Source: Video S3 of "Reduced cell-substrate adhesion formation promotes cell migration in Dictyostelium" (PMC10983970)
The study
The authors ask how the amoeba Dictyostelium discoideum forms and regulates adhesions to the surface it crawls on, and what PaxillinB, its homologue of the mammalian focal adhesion scaffold Paxillin, does in adhesion and migration.

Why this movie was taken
It is a drug test on a randomly migrating cell. The cells lack their own PaxillinB (paxB-) and express GFP:PaxillinB and RFP:Lifeact, a marker of filamentous actin. LatrunculinA, which blocks actin polymerization, is added to the dish during imaging (final 1 µM). Methods give the addition at 4 min; a figure legend for this experiment says 2 min, so the exact moment is unsure. Left panel: GFP:PaxillinB (grey). Middle: RFP:Lifeact (grey). Right: merge, PaxillinB green and Lifeact magenta. Laser scanning confocal, single plane, one image every 5 s for 10 min, played at 10 frames per second. Scale bar 10 µm. No clock is visible in the frames checked. Some frames are repeated.

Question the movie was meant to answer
Does the distribution of PaxillinB in the cell depend on actin polymerization?

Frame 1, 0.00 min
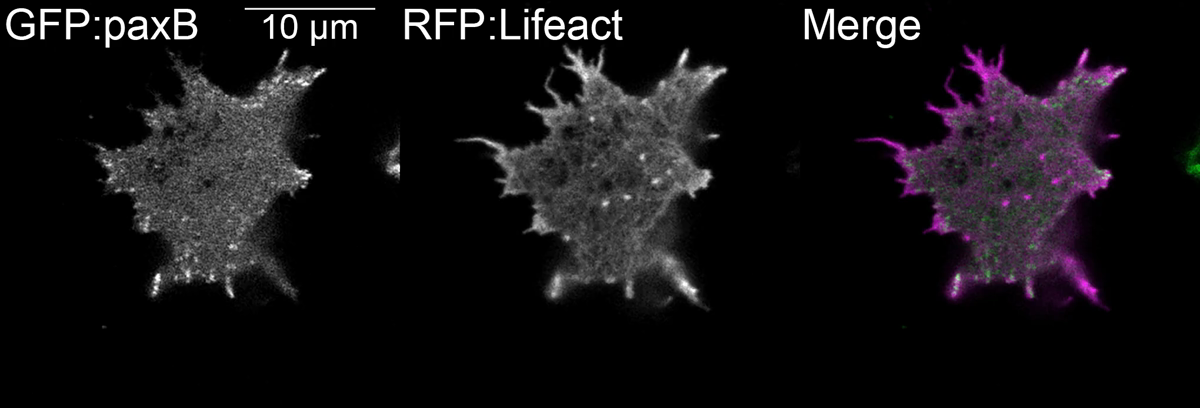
This Dictyostelium cell crawls by polymerizing actin under its membrane to push out pseudopods and filopodia, while gripping the substrate through small, short-lived contacts. Amoebae lack true integrins, but they have integrin-like Sib proteins, talins and PaxillinB. In animal cells, Paxillin is a scaffold at focal adhesions, coupled through its partners to actin. GFP:PaxillinB replaces the missing native protein here, and Lifeact reports filamentous actin. LatrunculinA will sequester actin monomers, so filaments that turn over should not be replaced. The test is whether PaxillinB keeps its places without them.

At the start, presumably before the drug, the cell is well spread and its actin system is intact. Lifeact marks a fine cortical meshwork, strong filopodia and spiky protrusions around the margin, and several compact foci within the cell footprint, possibly endocytic sites or ventral actin foci. PaxillinB is spread diffusely with fine puncta, and is concentrated in discrete spots near the margin and along some projections, probably adhesion sites. The overlap is partial: some projections carry both markers, while several filopodia on the opposite side are rich in actin but have little PaxillinB, and the inner actin foci show no obvious matching PaxillinB. So PaxillinB does not simply follow filament density. One frame cannot show the direction of migration.

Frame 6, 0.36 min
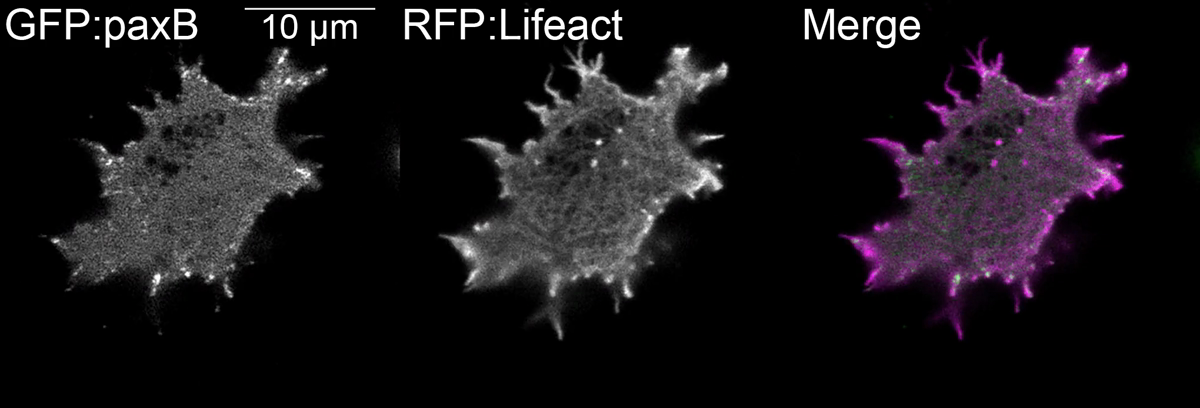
Actin polymerization is still driving rapid shape change, so the cell behaves as expected before LatrunculinA. On the side away from the two-pronged arm, small Lifeact-rich bulges swell within seconds and merge into a broad pseudopod. Its front looks hazy at first, probably because it is raised off the substrate, then sharpens as it settles into the focal plane, with F-actin strongest at its edge. GFP:PaxillinB enters the lobe mostly as a diffuse pool, with a few spots at the margin, so actin probably builds the protrusion first and PaxillinB gathers as it makes contact.

Meanwhile, one of the large projections on the opposite flank thins and withdraws. PaxillinB spots along the neighbouring margin stay roughly in place as the actin around them remodels, as expected for substrate-anchored sites.

The inner actin foci briefly multiply, then mostly vanish within seconds, still without obvious matching PaxillinB. This fast turnover would fit endocytic actin bursts, but does not prove them.

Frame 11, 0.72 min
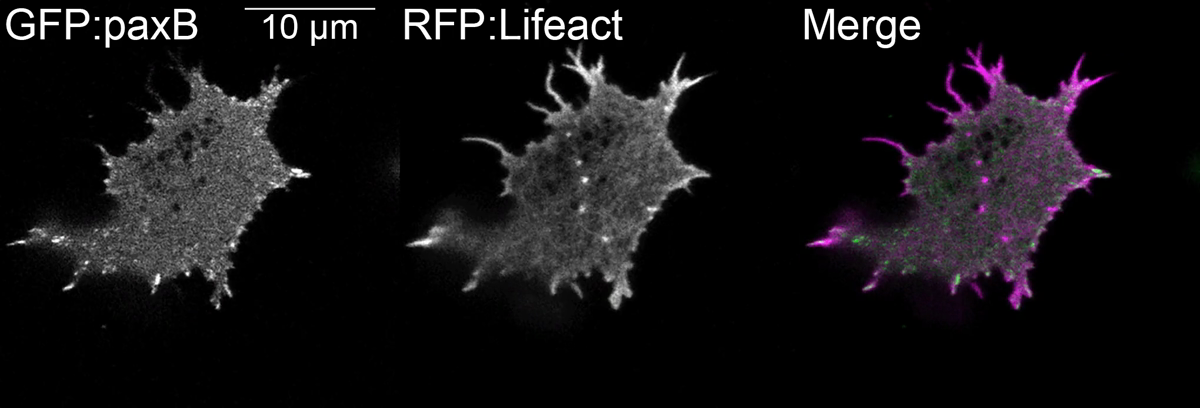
The cell still builds and dismantles protrusions within seconds, so actin polymerization looks intact and nothing here suggests LatrunculinA is acting. The broad pseudopod does not hold as a wide lobe: it extends further, then narrows into a tapered arm with F-actin strongest at its tip. Hazy signal along its flank suggests part of it lies off the substrate. PaxillinB spots now stand out in this arm, several just behind the actin-rich tip, which fits contacts forming or persisting after the actin front has moved on.

On the opposite flank, a ruffling lobe swells, then shrinks to a point that keeps a bright PaxillinB spot, probably an anchor resisting retraction. The two-pronged arm also thins into spikes. Along the lower margin, a long projection withdraws while a PaxillinB spot near its base stays put.

Inner actin foci keep flashing on and off, with no clear PaxillinB partner, so the two systems still overlap only partly.

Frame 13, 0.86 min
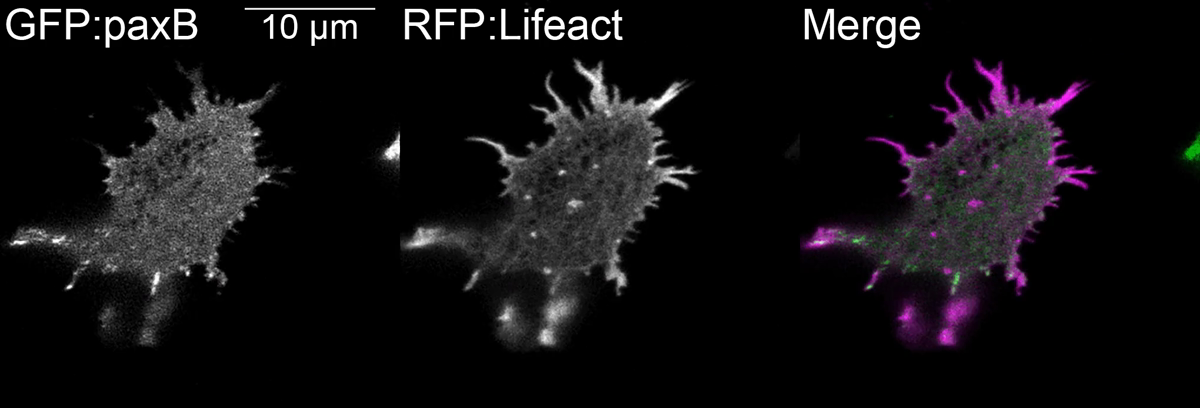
Actin polymerization is still launching new protrusions, now mainly from the lower margin. There, hazy Lifeact-rich lobes brighten within seconds beyond the cell edge, probably new pseudopods still raised off the substrate. They carry only a faint, diffuse PaxillinB signal, again suggesting that actin comes before adhesion-site assembly. The PaxillinB streak at the base of one lobe holds its position as the lobe grows out past it, as expected for an existing contact.

The opposite flank gives way. Its pointed projection collapses to a rounded edge bearing thin actin spikes, probably retraction fibres. The bright PaxillinB spot at its tip first thins, then almost disappears while F-actin remains. This anchor therefore held only briefly, and filaments alone do not keep PaxillinB there, although a slight focus change could contribute to the loss.

In the tapered arm, the sharp actin tip blurs but the PaxillinB spots persist. Inner actin foci keep re-forming without clear PaxillinB partners. There is still no sign of LatrunculinA.

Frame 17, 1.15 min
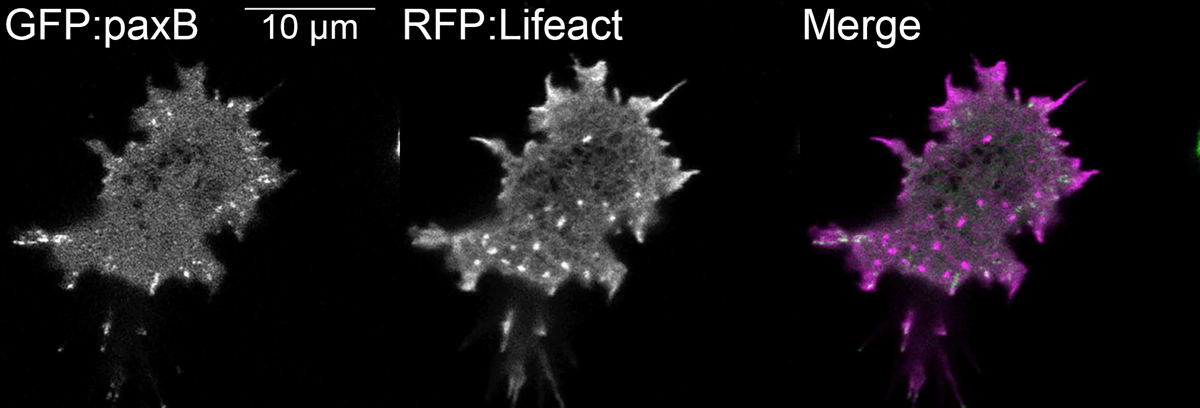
Actin polymerization now spreads the cell in several directions, still with no sign of LatrunculinA. The raised lower lobe extends and comes down onto the substrate: its hazy Lifeact signal resolves into a spiky, F-actin-rich front, and PaxillinB spots appear along its flanks and then at its tip. This strengthens the earlier reading that actin builds the protrusion and PaxillinB gathers around contact. Within seconds the lobe is reduced in this plane to thin actin strands, either because it withdrew or because its middle lifted, yet two flank PaxillinB spots stay roughly in place.

Around the body, sheets fill the gaps between filopodia, and a second lobe joins the tapered arm to the lower margin. PaxillinB spots multiply along the spreading edges, while the arm's spots and the basal streak persist.

Actin foci first cluster mid-body, then become abundant in the newly spread lower region, again without consistent PaxillinB partners. They may be endocytic or ventral cortical actin bursts; these frames cannot distinguish them.

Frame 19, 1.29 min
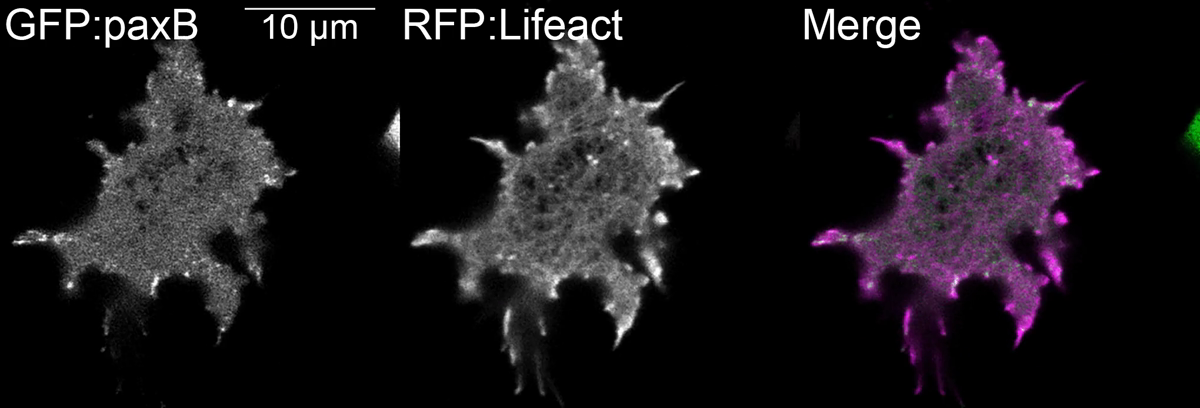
Actin polymerization is still intact, and protrusion now shifts to the two ends of the cell. At the end farthest from the raised lower lobe, small actin-rich bumps swell and merge into a knobbly pseudopod carrying mostly diffuse PaxillinB, again with actin ahead of adhesion-site assembly. At the lower corner opposite the tapered arm, one lobe lengthens into a pointed arm while F-actin-rich patches appear alongside it, leaving a gap between them, probably where a neighbouring protrusion touches down.

The abundant actin foci thin out, reappear at other positions, then nearly vanish. Edge growth continues, so this looks like turnover rather than LatrunculinA. Some inner PaxillinB puncta fade too, so a slight focus change may contribute.

The spots in the tapered arm and the basal streak persist. In the raised lower lobe, actin strands sharpen and brighten while the flank PaxillinB spots weaken, so those contacts were shorter-lived than they seemed, and filaments alone do not retain PaxillinB there.

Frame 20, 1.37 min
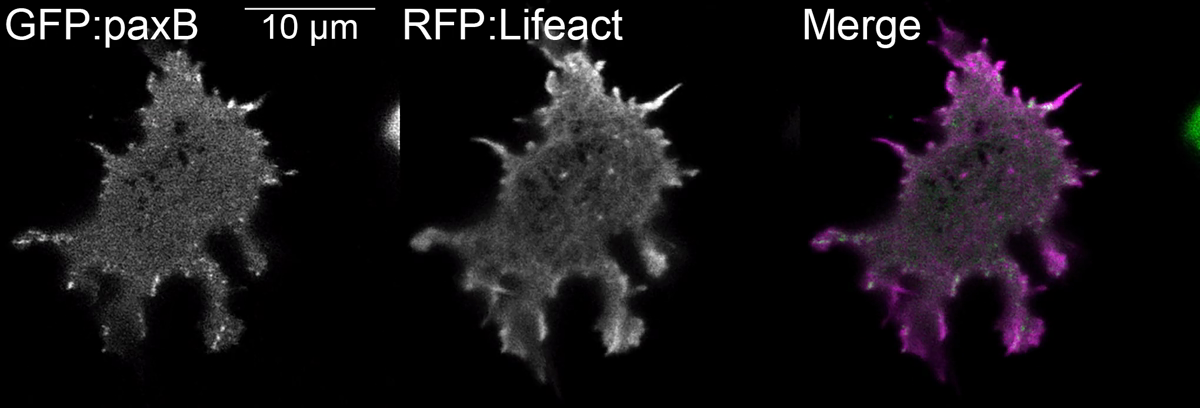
Actin polymerization is still extending the cell, and the raised lower lobe now reaches the imaging plane again. The space between its two F-actin strands fills with cytoplasm continuous with the body. This supports the earlier alternative that its middle had lifted rather than withdrawn. PaxillinB spots are clear again along one flank, so their recent weakening may partly reflect lost focus rather than disassembly.

At the lower corner, the pointed arm broadens at its end into an F-actin-rich, ruffled lobe on a narrower neck, with several PaxillinB spots inside, probably new contacts. The neighbouring patch rounds into a second small lobe that seems joined to the cell edge. At the opposite end, the knobbly pseudopod sends out a hazy actin-rich extension with little PaxillinB.

The basal PaxillinB streak stays put although F-actin beside it weakens, while one lateral filopodium keeps its F-actin as PaxillinB fades. The inner actin meshwork looks smoother, but with protrusion this active, a slight focus change is likelier than LatrunculinA.

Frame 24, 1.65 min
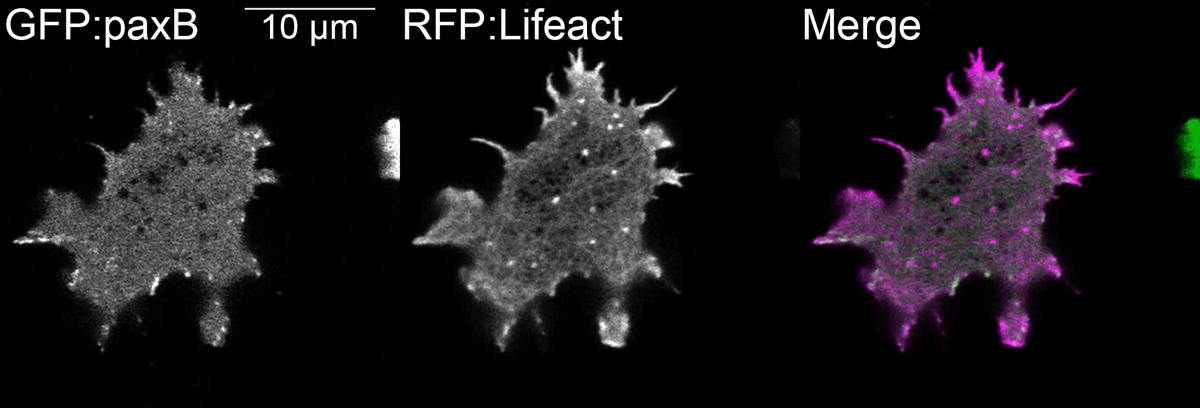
Actin polymerization is still remodelling the cell within seconds, with no sign of LatrunculinA. Beside the tapered arm, a hazy actin-rich knob appears, swells and joins the arm as a broad sheet. PaxillinB in the new sheet is mostly diffuse, while the arm's older spots persist along its edge, again placing actin-driven protrusion ahead of adhesion-site assembly.

The raised lower lobe fills out, splits into prongs, then dwindles to thin spikes, one still carrying PaxillinB spots. At the lower corner, cytoplasm closes the gap beside the pointed arm; the arm's neck then fades from the plane, leaving its actin-rich end almost isolated, probably because the neck has thinned or lifted. The basal PaxillinB streak holds throughout.

At the opposite end, the hazy extension gives way to a crown of F-actin-rich filopodia with little PaxillinB. The inner foci nearly vanish, then many reappear as the meshwork sharpens, still without clear PaxillinB partners. This supports a focus change, rather than drug action, behind the earlier smoothing, so some apparent foci turnover may also be focal.

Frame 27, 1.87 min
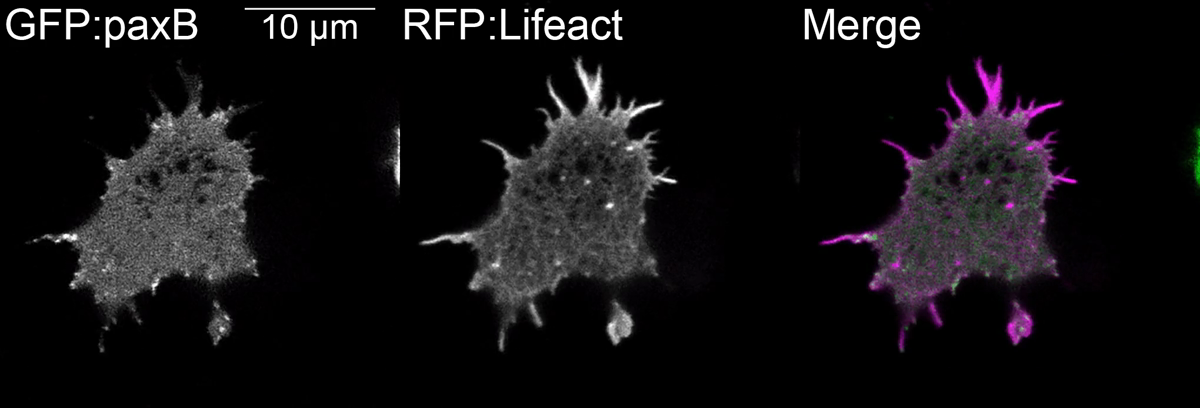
The cell shifts from spreading to net retraction. The sheet beside the tapered arm collapses within seconds, leaving a thin F-actin-rich process, probably a retraction fibre. PaxillinB spots along this process stand out as the sheet withdraws, then dim toward the tip while those near the base remain. PaxillinB therefore outlasts the sheet, but not uniformly along the filaments.

At the knobbly end, cytoplasm withdraws between long filopodia that stay rich in F-actin with little PaxillinB. A small lateral lobe also shrinks into spikes. The lower-corner lobe dwindles to an island that keeps a few PaxillinB spots, and the basal streak finally weakens.

A neighbouring cell at the field edge draws back too, so a shared disturbance such as drug addition is possible, but one neighbour could do this by chance. The cortical meshwork persists and actin foci vanish and return, so ordinary retraction remains plausible and LatrunculinA action is unproven.

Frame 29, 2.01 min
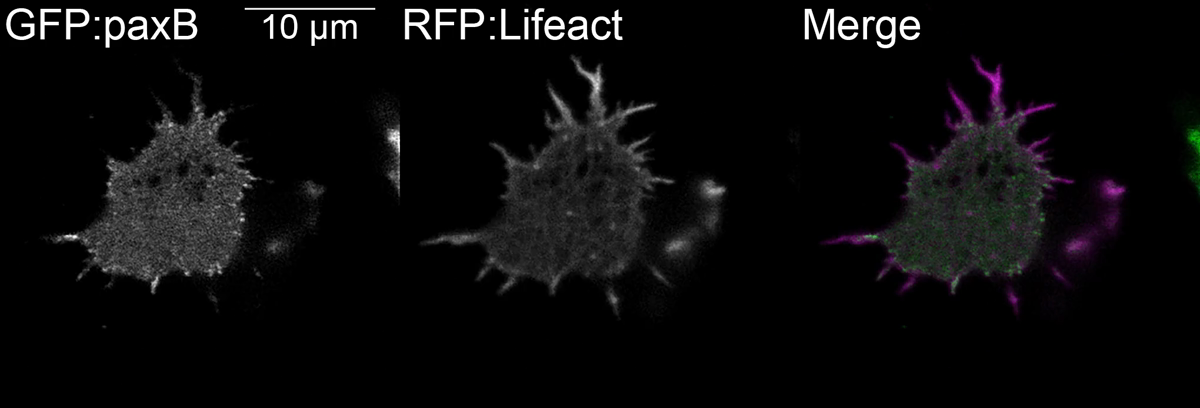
The cell keeps pulling in its margin at the substrate while probably still building a protrusion above it. The lower border retracts and rounds, and the isolated end of the lower-corner lobe shrinks to a thin Lifeact-positive spike that loses most of its PaxillinB. Beyond that flank, a hazy Lifeact-rich patch appears and becomes an arc with two bright ends and little PaxillinB, probably a raised pseudopod or curved ruffle, although its link to the body is not in this plane. If so, actin is still polymerizing.

Lifeact dims across the cortical meshwork and filopodia, and most bright inner foci fade, while PaxillinB changes less and its spots stand out along the margin and at the tapered arm's base. Early LatrunculinA action could cause this, but so could a focus change, and the filopodia keep their shape.

The neighbouring cell has moved back into view, which weakens my earlier suggestion of a shared disturbance.

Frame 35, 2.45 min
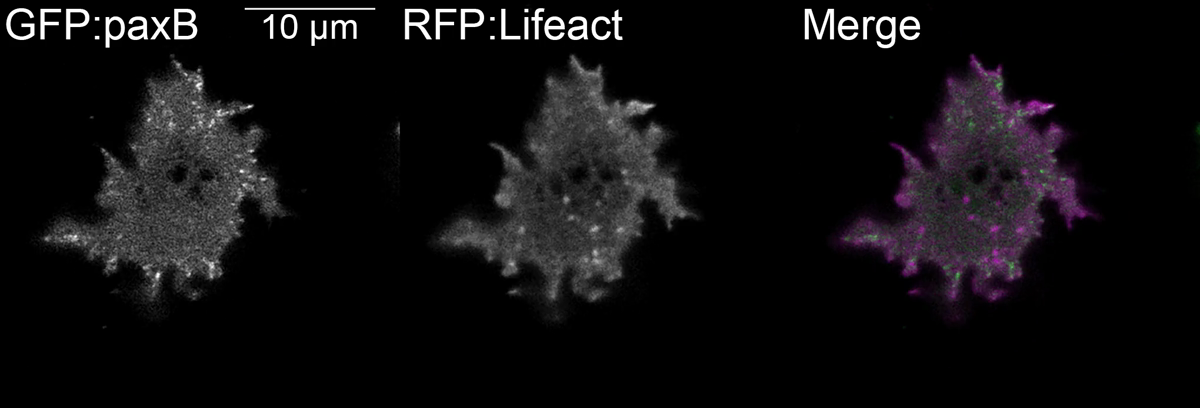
Actin polymerization drives the cell back into spreading, so my suggestion that the Lifeact dimming might be early LatrunculinA action looks wrong: Lifeact brightens again within seconds, and inner foci return. The detached arc first condenses, then blurs and fades, as a raised pseudopod or ruffle would on withdrawing or leaving the plane.

The crown of filopodia then becomes a broad protrusion. Cytoplasm fills in at their bases, sheets appear between them and merge, and a lobe spreads from the adjoining flank, leaving only short filopodial tips. PaxillinB was sparse in these filopodia, but bright spots multiply as the sheets spread, again placing actin-driven extension ahead of PaxillinB clustering, probably at new contacts. The tapered arm also widens, with spots inside.

By the end, the Lifeact meshwork and cell edge look softer, while PaxillinB spots remain sharp. An early drug effect is possible, but a slight focus change could contribute, and discrete actin foci persist.

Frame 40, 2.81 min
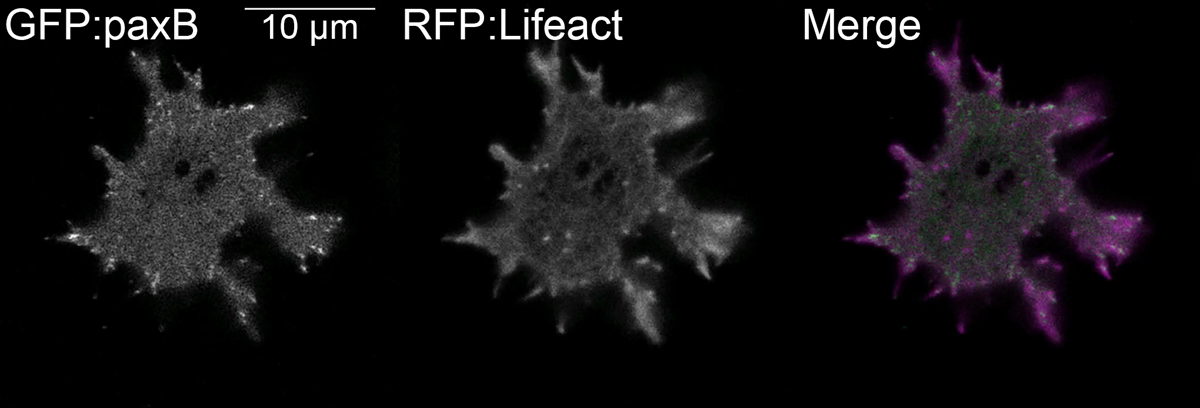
Actin polymerization is building large pseudopods on several sides at once, so LatrunculinA is not blocking it yet, and the softer meshwork at the end of my last note was probably focus. This favours addition at 4 min over 2 min, although a delay before the drug acts is possible.

The clearest case is the flank opposite the tapered arm. A small spiky lobe widens within seconds into a sheet with F-actin-rich edges, then into a fan. Its neck briefly leaves the plane, isolating the Lifeact-bright end, then returns, so the lobe probably arched over the substrate and touched down at its tip first. PaxillinB is faint and diffuse in the early sheet, then forms spots at the outer margin as the end settles, so contacts probably assemble there before the neck comes down. Next to it, isolated F-actin strands become a lobe reaching the body, with PaxillinB spots along it.

The tapered arm keeps its PaxillinB spots. Inner actin foci become sparse, but with such vigorous protrusion this is probably turnover or focus.

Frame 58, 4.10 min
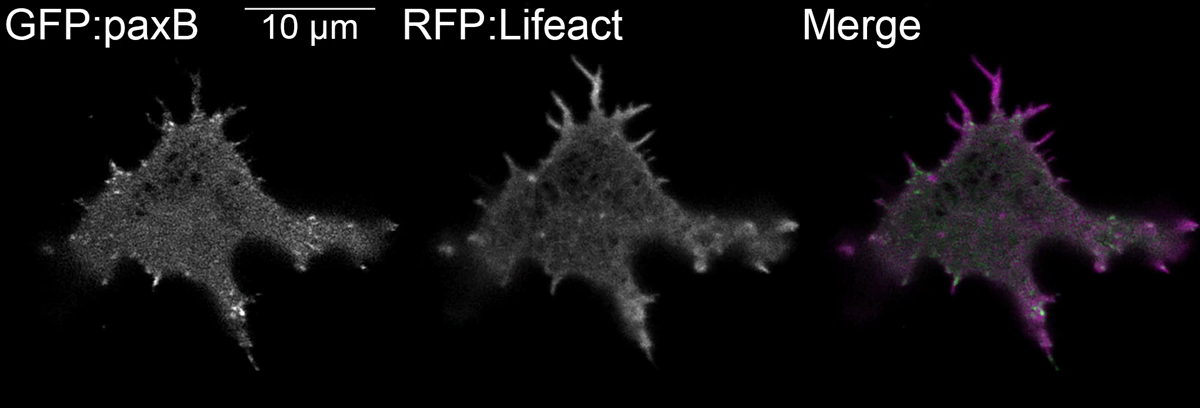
Actin polymerization still powers the cell through this interval. The pseudopods at the filopodia-crowned end collapse first, leaving F-actin-rich spikes. The tapered arm also thins, before its flank refills as a broad sheet and a hazy lobe extends nearby, hooks over and withdraws. Such growth well past 3 min makes effective LatrunculinA action from 2 min unlikely.

The opposite arm becomes the main site of PaxillinB clustering. As it lengthens, a few spots in its landed end grow into a dense field of short streaks, with F-actin there only moderate, while the hazier tip beyond it carries few. This is probably a patch of contacts left behind the advancing actin front.

By the end the cell is roughly triangular, its edges curving inward between the arms, as expected for a contractile cortex held at separate anchors. The lower lobe, after joining the body, narrows to a spike that keeps bright PaxillinB spots. At the crowned end, long filopodia are strong in Lifeact while PaxillinB gathers mainly near their bases. The tapered arm's bright spots have mostly gone, so those contacts do turn over.

Inner actin foci flash at changing positions, few lasting beyond 5 to 10 s.

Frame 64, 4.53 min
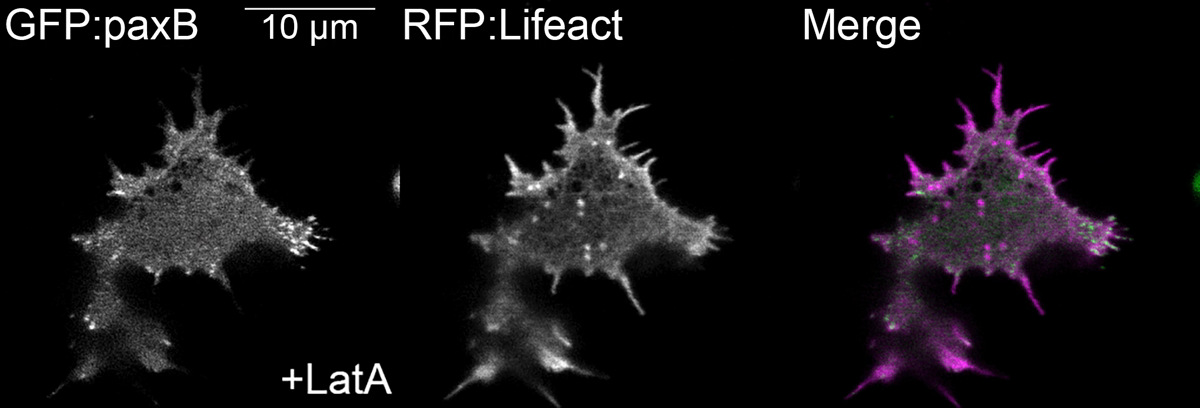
The +LatA label appears in the last frame, after actin polymerization has kept building protrusions throughout. At one image every 5 s, this 64th image falls about 5.25 min into the recording, later than either stated addition time. Neither 2 nor 4 min is settled by it, but no drug effect is visible before it. From the tapered-arm end, a raised Lifeact-rich pseudopod extends, splits into two lobes and sharpens into spiky tips as it approaches the substrate, with only a few PaxillinB spots.

The opposite arm shortens as its PaxillinB streaks crowd into a dense set at its end, some on small spikes, while F-actin there is only moderate. These are probably adhesions holding a retracting or settling edge. The lower arm shrinks to a thin Lifeact-positive filopodium and loses its bright PaxillinB spots.

In the last frame many inner foci appear at once, without clear PaxillinB partners. Lifeact and the diffuse PaxillinB pool brighten together by more than half, so a focus shift, perhaps from adding the drug, explains much of this better than an actin burst. Loss of filaments is not visible.

